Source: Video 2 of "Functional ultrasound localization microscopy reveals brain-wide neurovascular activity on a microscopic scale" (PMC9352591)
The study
The authors inject gas microbubbles into the blood of anaesthetised, untreated male Sprague-Dawley rats, image a coronal brain slice by ultrafast ultrasound through a craniotomy, and locate and track each bubble. They test whether this can measure blood flow during repeated sensory stimulation (for whiskers, 30 s rest, 30 s brushing, 10 s rest).

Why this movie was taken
It is a computer-generated animation of measured tracks, not raw footage. Bubbles passing through a chosen segment near the brain surface, at the top of one penetrating vessel, are kept; their whole paths are drawn as growing lines. Vessels are an arteriole and a venule in the barrel cortex on the stimulated pathway, and control ones. Bubbles flow downward in arterioles, upward in venules. Pixel size of the underlying maps about 6.5 µm. It opens with a title card. Panel layout, line colours (possibly bubble speed), and playback timing are not stated.

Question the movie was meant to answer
Which territory does each single arteriole supply or venule drain, and does it differ between rest and whisker stimulation?

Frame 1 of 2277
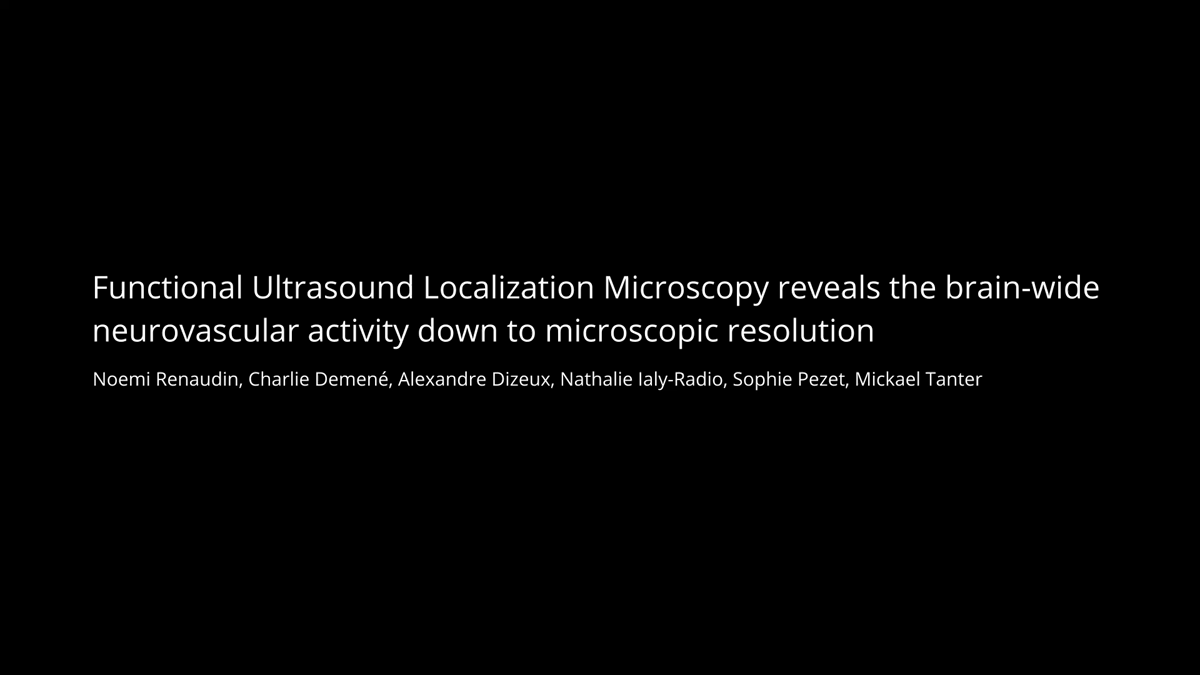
The system is the blood supply of the rat barrel cortex, the sheet of neurons that processes whisker touch. Arteries on the brain surface send arterioles straight down into the cortex, where each branches into capillaries that deliver oxygen and glucose; venules collect the blood and carry it back up to the surface. Smooth muscle around the arterioles, and contractile pericytes further downstream, set the resistance. From other work, active neurons, interneurons and astrocytes release signals such as nitric oxide, prostanoids and potassium, and endothelium relays dilation upstream, so flow rises within a second or two of whisker brushing.

Gas microbubbles stay inside the vessels and travel with the blood, so each track samples one route through this network. Selecting bubbles at the top of one arteriole should map the tissue it feeds, and at the top of one venule the tissue it drains. Stimulation could send more bubbles, speed them up, or make more branches detectable; a wider mapped territory need not mean new vessels, since more bubbles alone sample more branches.

This frame holds only the title card, so no vessel or track is visible yet, and the state of the circulation, resting or stimulated, cannot be read.

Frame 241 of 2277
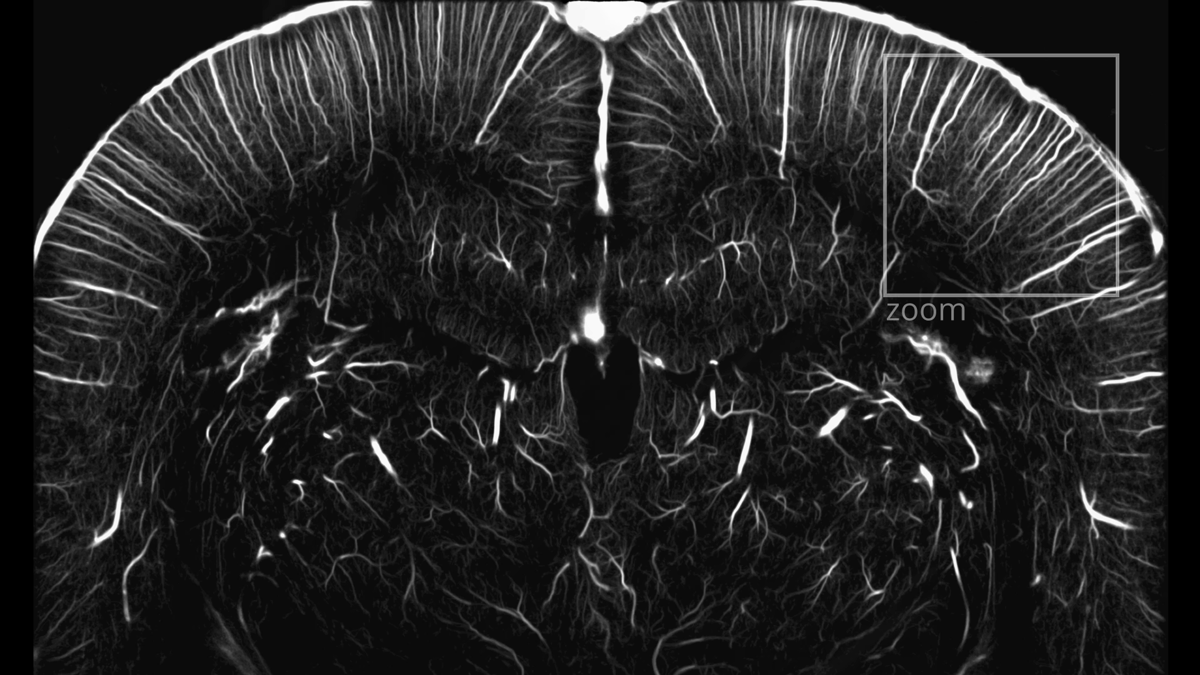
The cortex is supplied and drained by closely spaced vessels that dive from the surface at right angles, and the accumulated bubble tracks now show this plumbing across the coronal slice. Brighter vessels have probably carried more bubbles, so the map favours high-flow trunks over capillaries. Beneath the cortex, the darker band is probably white matter, whose lower metabolic demand needs fewer vessels; deeper, the hippocampus and thalamus have branching vessels instead of parallel ones. The large bright vessel at the dorsal midline is probably the superior sagittal sinus, which collects blood from cortical veins.

The box marks dorsolateral cortex on one side, presumably the barrel cortex. There, some penetrating vessels end at shallow depths while others reach the deep layers, and one forks near the white matter, so neighbouring trunks probably serve different layers. Without flow direction, arterioles cannot be told from venules. The vascular map stays unchanged once it appears, so no response to whisker brushing can be read yet.

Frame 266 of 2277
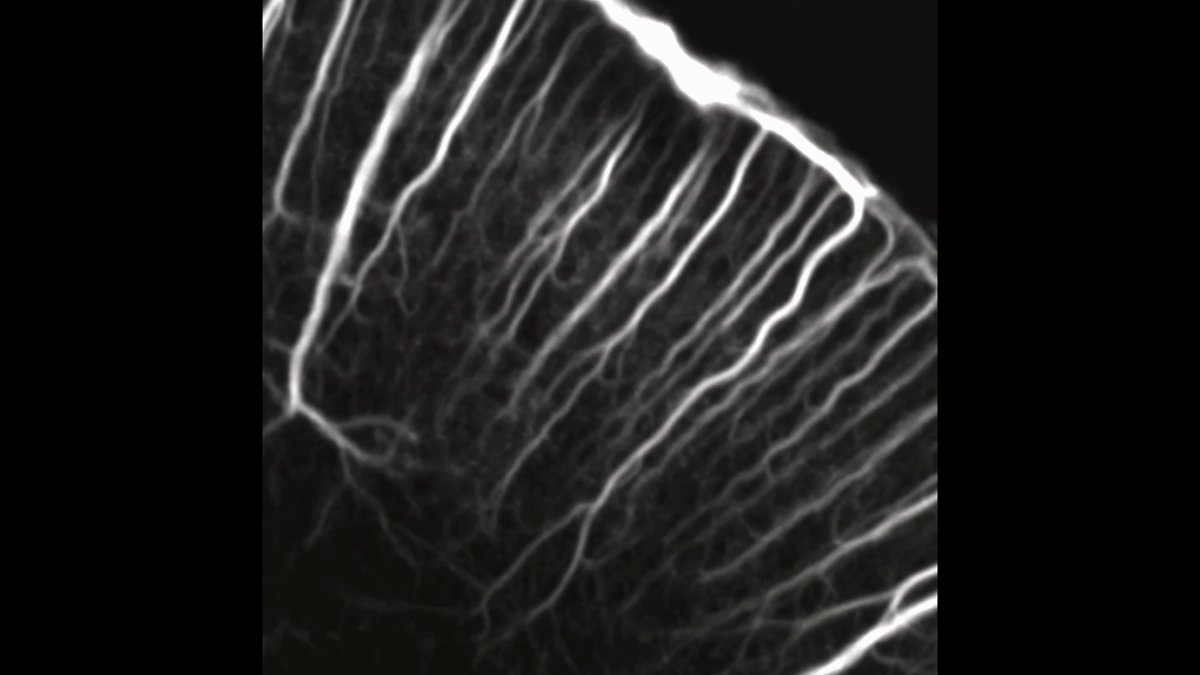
The circulation itself shows no change here; the movie has moved in on the boxed, presumably barrel, cortex, where the plumbing of single vessels can now be followed. A large pial vessel runs along the brain surface, and one trunk bends sharply from it, dives through most of the cortical depth, then divides and fades. Such fading fits blood being shared among branches in an arteriole, or tributaries joining on the way up in a venule, though a trunk leaving the slice would also fade.

The forked vessel stays bright down to its split near the white matter. Direction-resolved maps of this same cortex in the study's companion movie show blood rising in it, so it is a venule: the fork is where deep tributaries join, and it probably drains the deepest layers and white matter more than the layers it crosses. Its shorter neighbours probably serve or drain upper layers. Between trunks, a faint mesh probably includes the small branches and capillaries where most exchange occurs. Trunks lie so close that their territories may interleave, and some crossings may be overlap within the slice's thickness, which individual bubble paths could help resolve.

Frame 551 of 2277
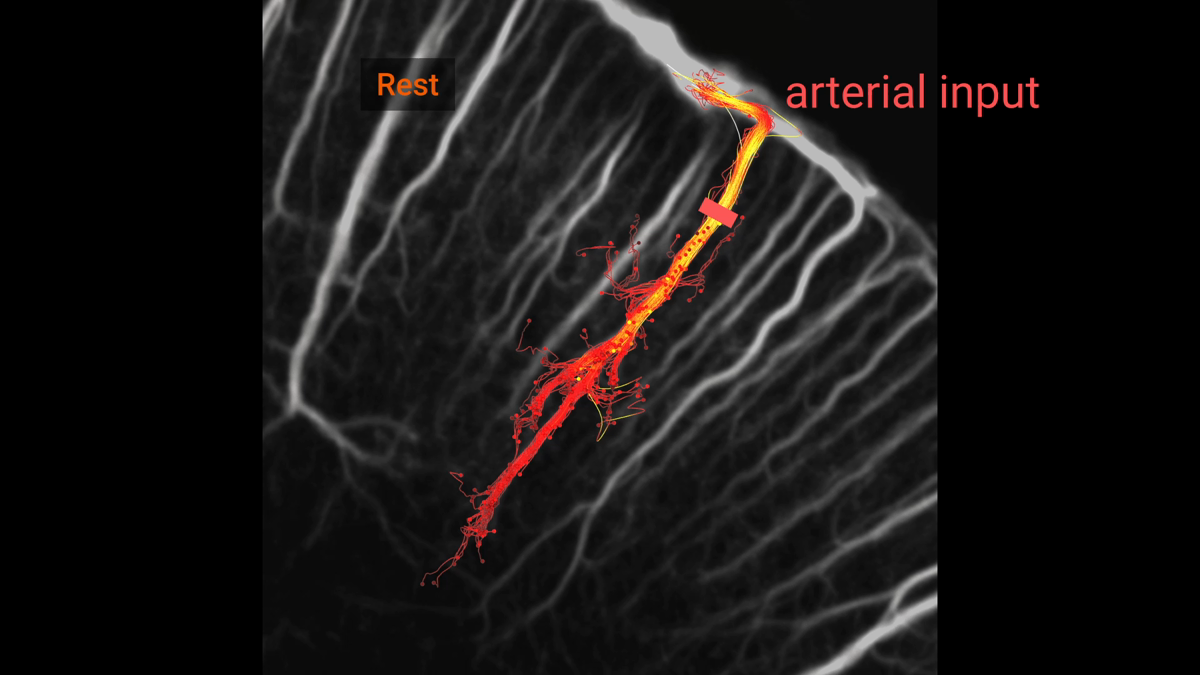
At rest, this penetrating vessel works as an arteriole: bubbles enter from the pial vessel, turn sharply into the trunk and run down through the cortex, settling the direction the static map could not give. Few paths leave the trunk near the surface, though bubbles diverted above the selected segment would be excluded. Below it, a first cluster of paths peels off sideways about 0.7 mm down, within the depth of layer 4 in other rats (575-900 µm, PMC5645532), where thalamic input drives high oxygen demand. A denser fan surrounds a fork at about 1.0-1.2 mm, so probably in upper layer 5. One main branch continues to about 2 mm, near the base of the cortex.

If line shade codes speed, flow is fastest in the trunk's core and slower at its edges and in the branches, as wall friction and division of flow would predict. The bubbles do not start together: at the outset they already lie strewn from the pial vessel to the segment, each path beginning where its bubble was first tracked. Some lateral paths reach neighbouring trunks, supporting interleaved territories, although overlap within the slice remains possible. Path ends may be lost tracking or exit from the slice, so this outline is a minimum resting territory.

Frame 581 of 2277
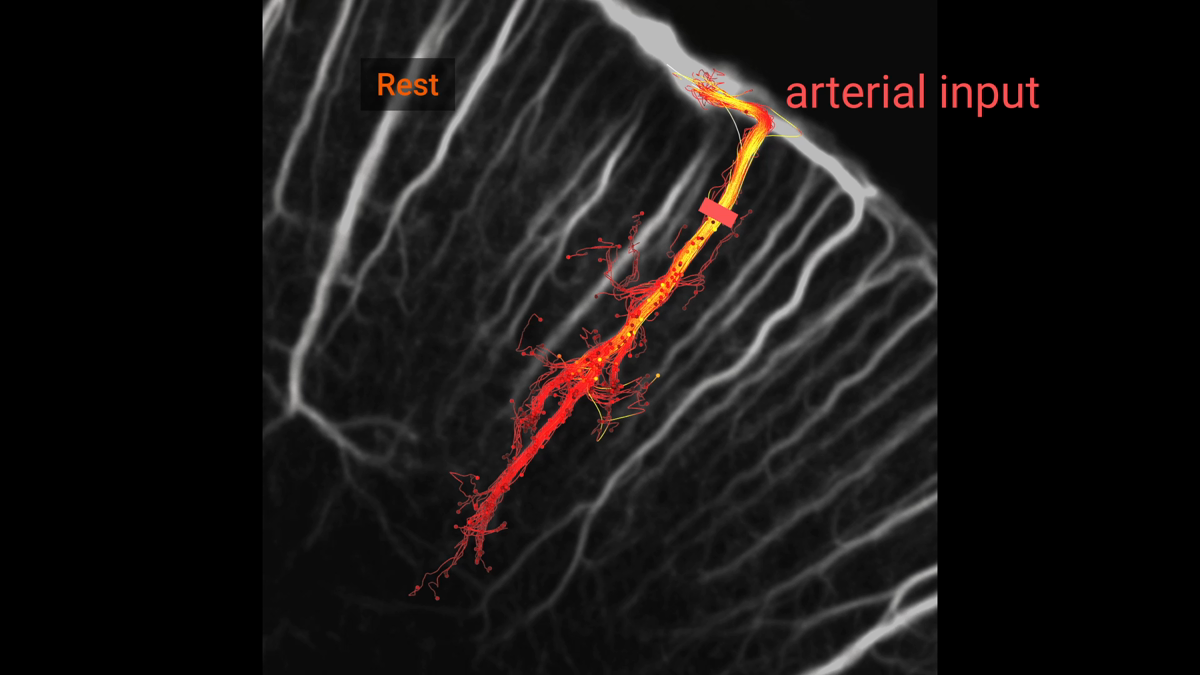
The resting arteriole keeps delivering blood along the routes already seen, and its mapped territory grows only at the fringes. Bubbles still descend the trunk toward the mid-depth fork, while the deepest paths creep further down, a short side path appears off the deep branch, and fine paths above and beside the fork lengthen slightly. Some endpoints I treated as finished were therefore bubbles still travelling.

This slow outward creep fits blood losing speed as each division adds total cross-section and the vessels narrow. These bubbles are probably entering precapillary arterioles and capillaries, where slow passage allows time for oxygen exchange. The small gain suggests that the main branches are already sampled, although slow or out-of-slice capillary paths would be missed.

One path beside the fork makes a sharp bend in a shade otherwise found mostly in the trunk, so it may join two different bubbles and should not be counted as supply.

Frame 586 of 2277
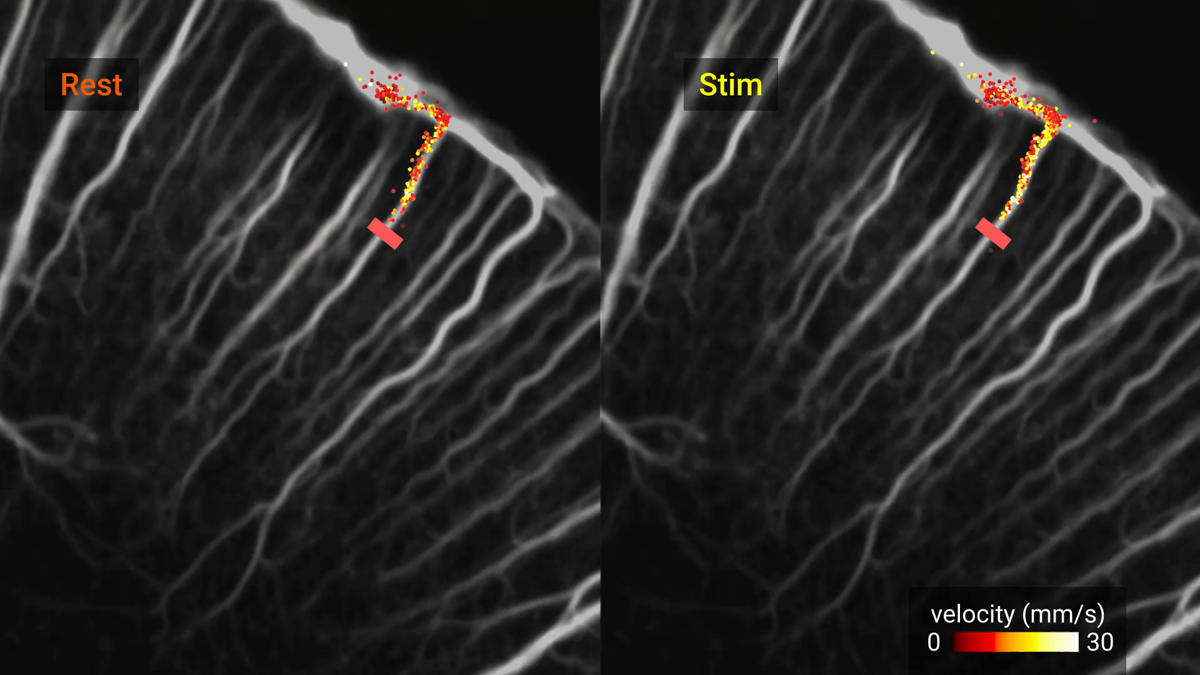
The same arteriole is now set up for comparison between rest and whisker stimulation, with bubbles in both states lying along the route from the pial vessel, around the bend, to the selected segment. Almost none has passed it, so the fed territory cannot yet be compared. The stimulated approach already looks busier and faster: bubbles cover about a fifth more area, and slightly over half of that area is above 15 mm/s, against 43% at rest. This would fit upstream dilation raising inflow, though one starting moment of pooled tracks is thin evidence.

The speed key confirms that shade codes velocity, up to 30 mm/s. Many trunk bubbles fall in its upper half, while the earlier branches were mostly in its lower half, supporting slowing as flow divides. Pial bubbles look slow, perhaps partly because movement through the slice thickness is missed.

So many bubbles in one arteriole were probably pooled over time and aligned, each starting where its own track begins. The shared static map cannot show dilation.

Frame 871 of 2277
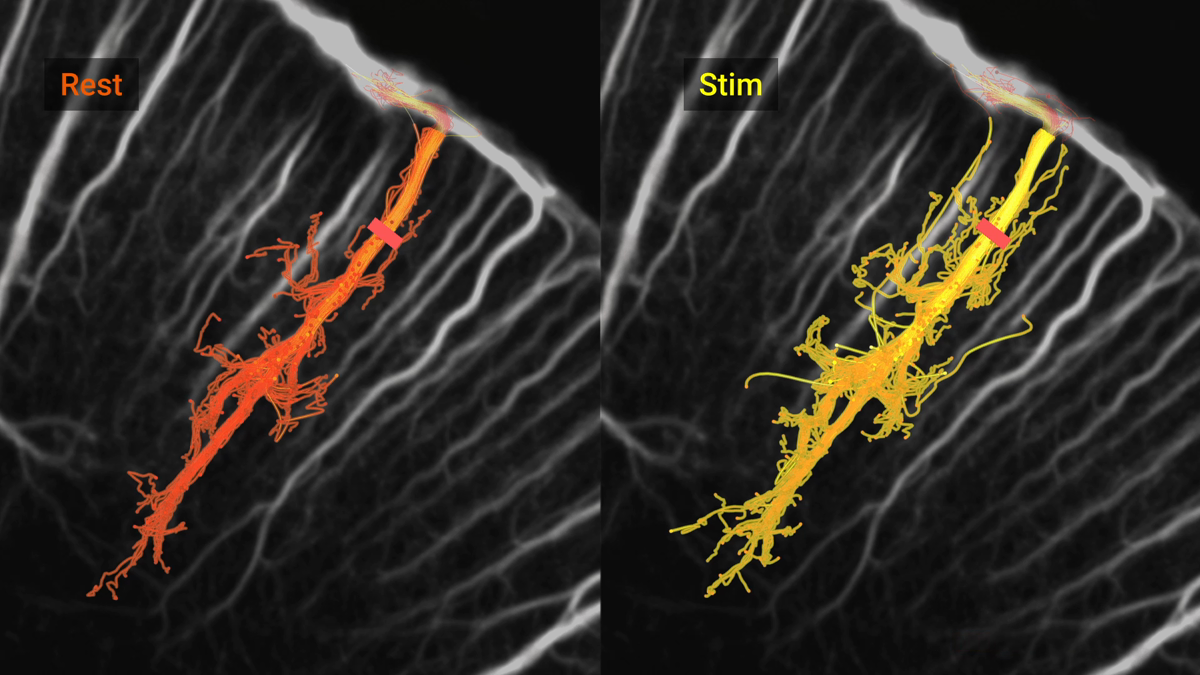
The arteriole feeds the same core territory in both states, but during whisker stimulation its bubbles trace more side paths. In each state bubbles descend past the selected segment, slow toward the mid-depth fork and follow the two limbs to about 2 mm at similar pace. The stimulated gain is mainly lateral: denser paths near the segment, around the fork and among the deepest twigs, some curling back toward the surface.

Dilation of the arteriole and its first branches probably raises inflow, sending more bubbles into existing small vessels. More bubbles alone would also reveal more branches, so capillary recruitment is not shown. Trunk speed is little changed near the surface, just over 20 mm/s, but is held deeper: about 16 against 11 mm/s above the fork.

Two stimulated bubbles climb the neighbouring trunk, so that neighbour is probably a venule. One leaps to it from near the fork at close to the top of the speed key, then rises into the pial vessel; capillary bubbles elsewhere move below 2 mm/s (PMC12799139), so two bubbles were probably joined. The other winds across slowly near the segment before rising, a better candidate for true capillary crossing. Other long, fast lateral paths are probably also linking errors. Shade now marks state, so final brightness should not be compared as speed.

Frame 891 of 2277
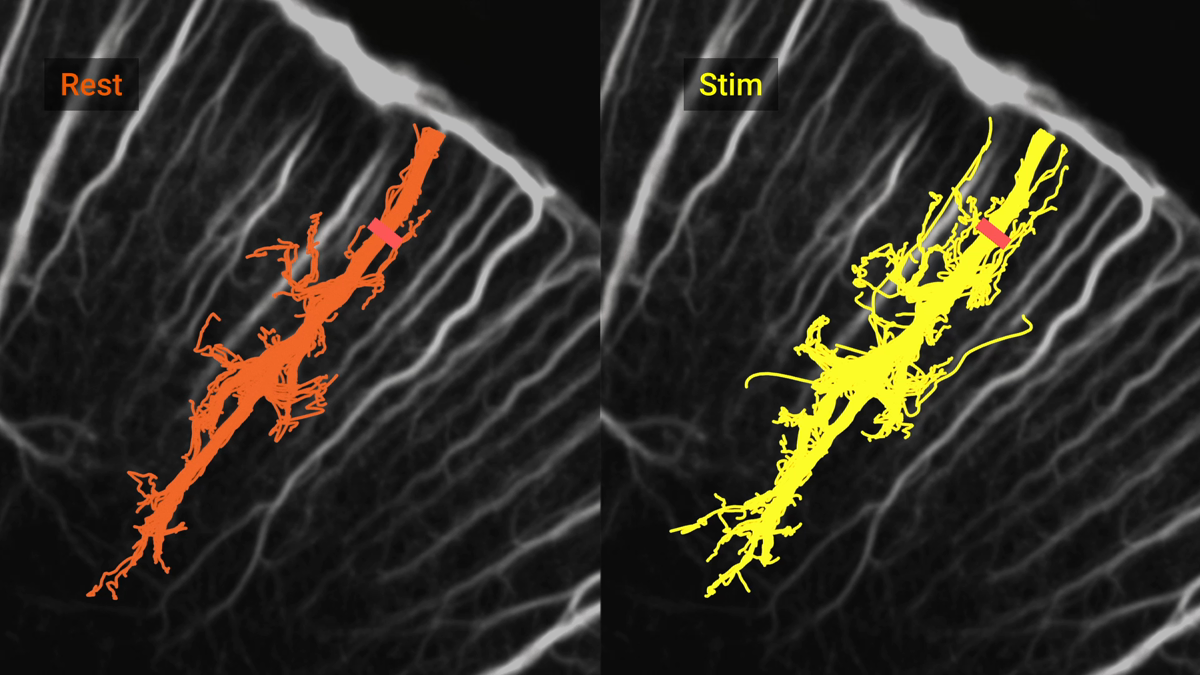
The arteriole's supply did not visibly change here: no path lengthens or branches in either state, so these are probably the final mapped territories. The pial approach is dropped and the speed shading gives way to one flat tone per state, leaving the trunk and the tissue downstream as the compared territory.

The stimulated territory is still wider mainly at the sides, with similar depth, which fits more bubbles entering side branches of a fixed arterial tree. Flat tone gives a path carrying one bubble the same weight as a trunk carrying hundreds, so extra area is not a proportional rise in flow, and the thicker-looking trunk is not evidence of dilation. A few resting twigs, including one off the deep limb, have no stimulated counterpart, so chance sampling by rare bubbles also shapes both outlines.

The long ascending stimulated path is kept in this outline, although its bubbles were climbing the neighbouring vessel rather than being delivered to shallow tissue. The shorter recurrent paths remain better candidates for arteriolar branches.

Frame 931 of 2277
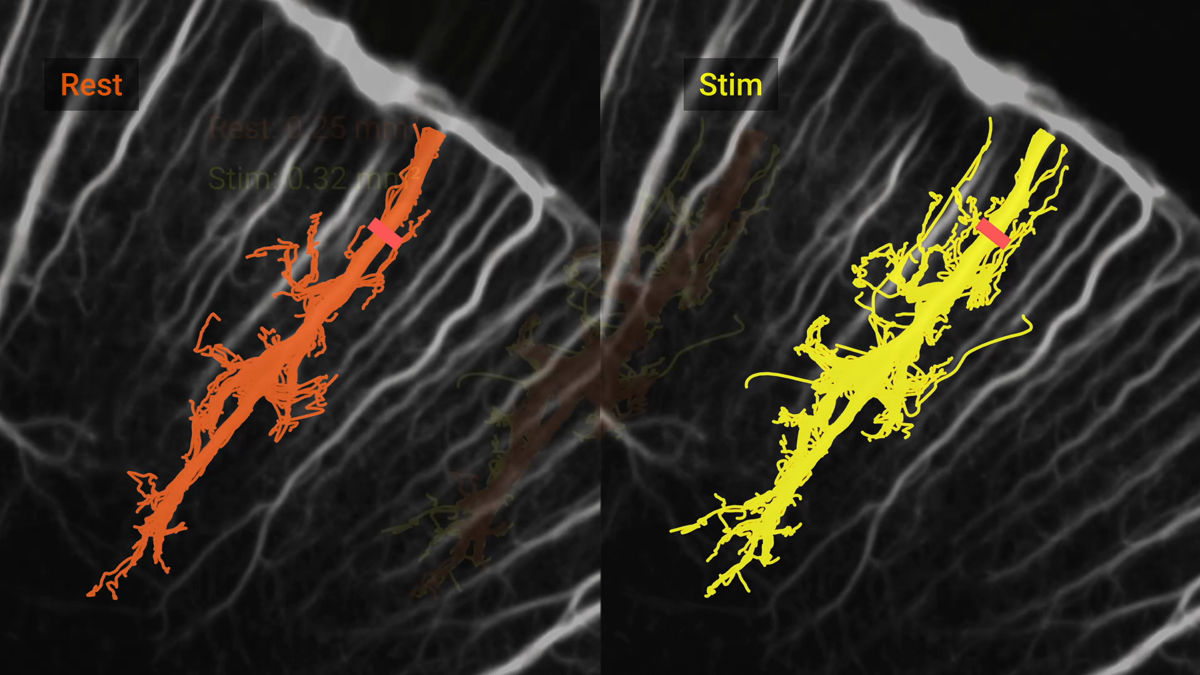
The arteriole's supply did not change over this interval: no path grows in either state. Instead, a faint superposition of the two mapped territories is fading in, with an area for each. The stimulated figure reads 0.32 and the resting one appears to be 0.25, presumably in mm², so the mapped territory would be roughly a quarter larger during whisker brushing.

In the overlay, the resting territory occupies the shared trunk, fork and deep limbs, while the paths unique to stimulation fringe it on both sides. This fits one fixed arterial tree whose small side branches carry more bubbles when inflow rises, probably through dilation of the arteriole and its first branches.

The area is a flat projection of paths, not a tissue volume or a flow rate. The outlines as drawn differ more than the figures, by about 40%, so fine paths may be drawn wider than they were counted, or some may be left out; whether the doubtful long lateral and ascending paths are counted cannot be told. Area also depends on bubble number, so the gain alone cannot separate newly perfused branches from better-sampled ones.

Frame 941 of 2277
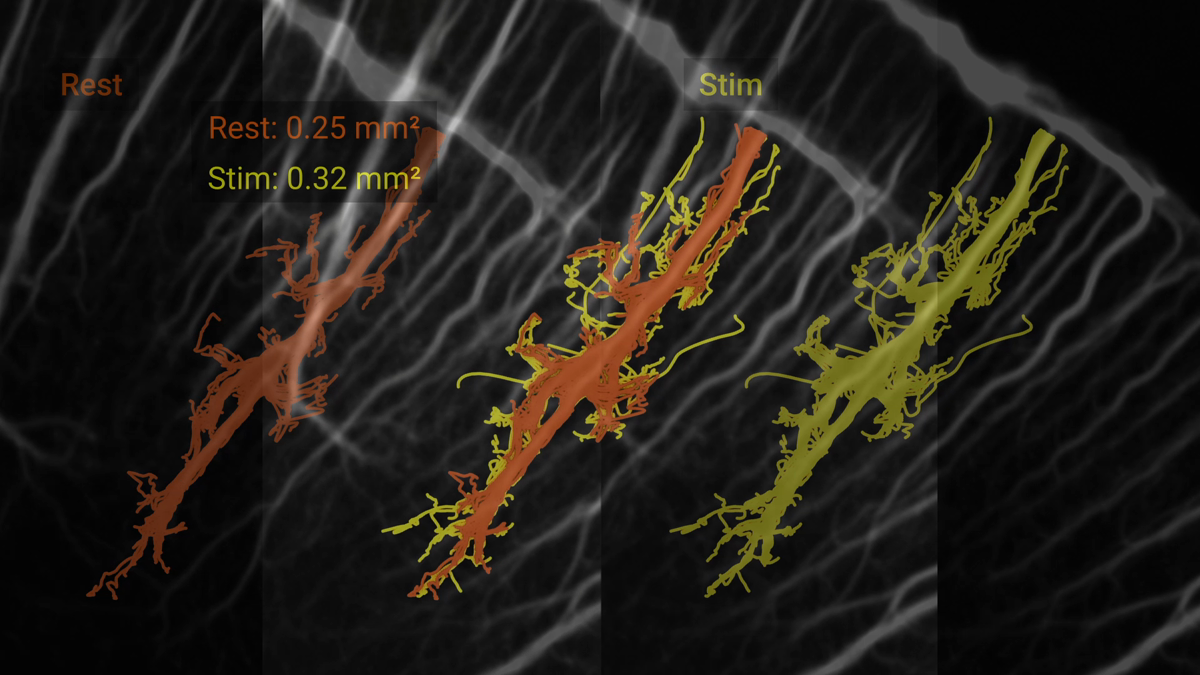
The arteriole's supply did not change here; the two states are now superimposed, and the labels confirm 0.25 mm² at rest and 0.32 mm² during whisker stimulation, a gain of about 28%.

Along the upper trunk, the stimulated paths barely project beyond the resting ones, so little of the added area comes from a wider trunk. That does not exclude dilation, since widening by a few micrometres would be near or below the map's 6.5 µm pixel. The extra paths lie beside the trunk at nearly every depth, from the upper cortex past the fork to the deep twigs. Such a spread would fit raised inflow reaching side branches throughout the cortical depth rather than one layer alone, probably because whisker input activates the whole column.

The resting paths are drawn on top, so the overlay shows what stimulation added but cannot reveal branches sampled only at rest.

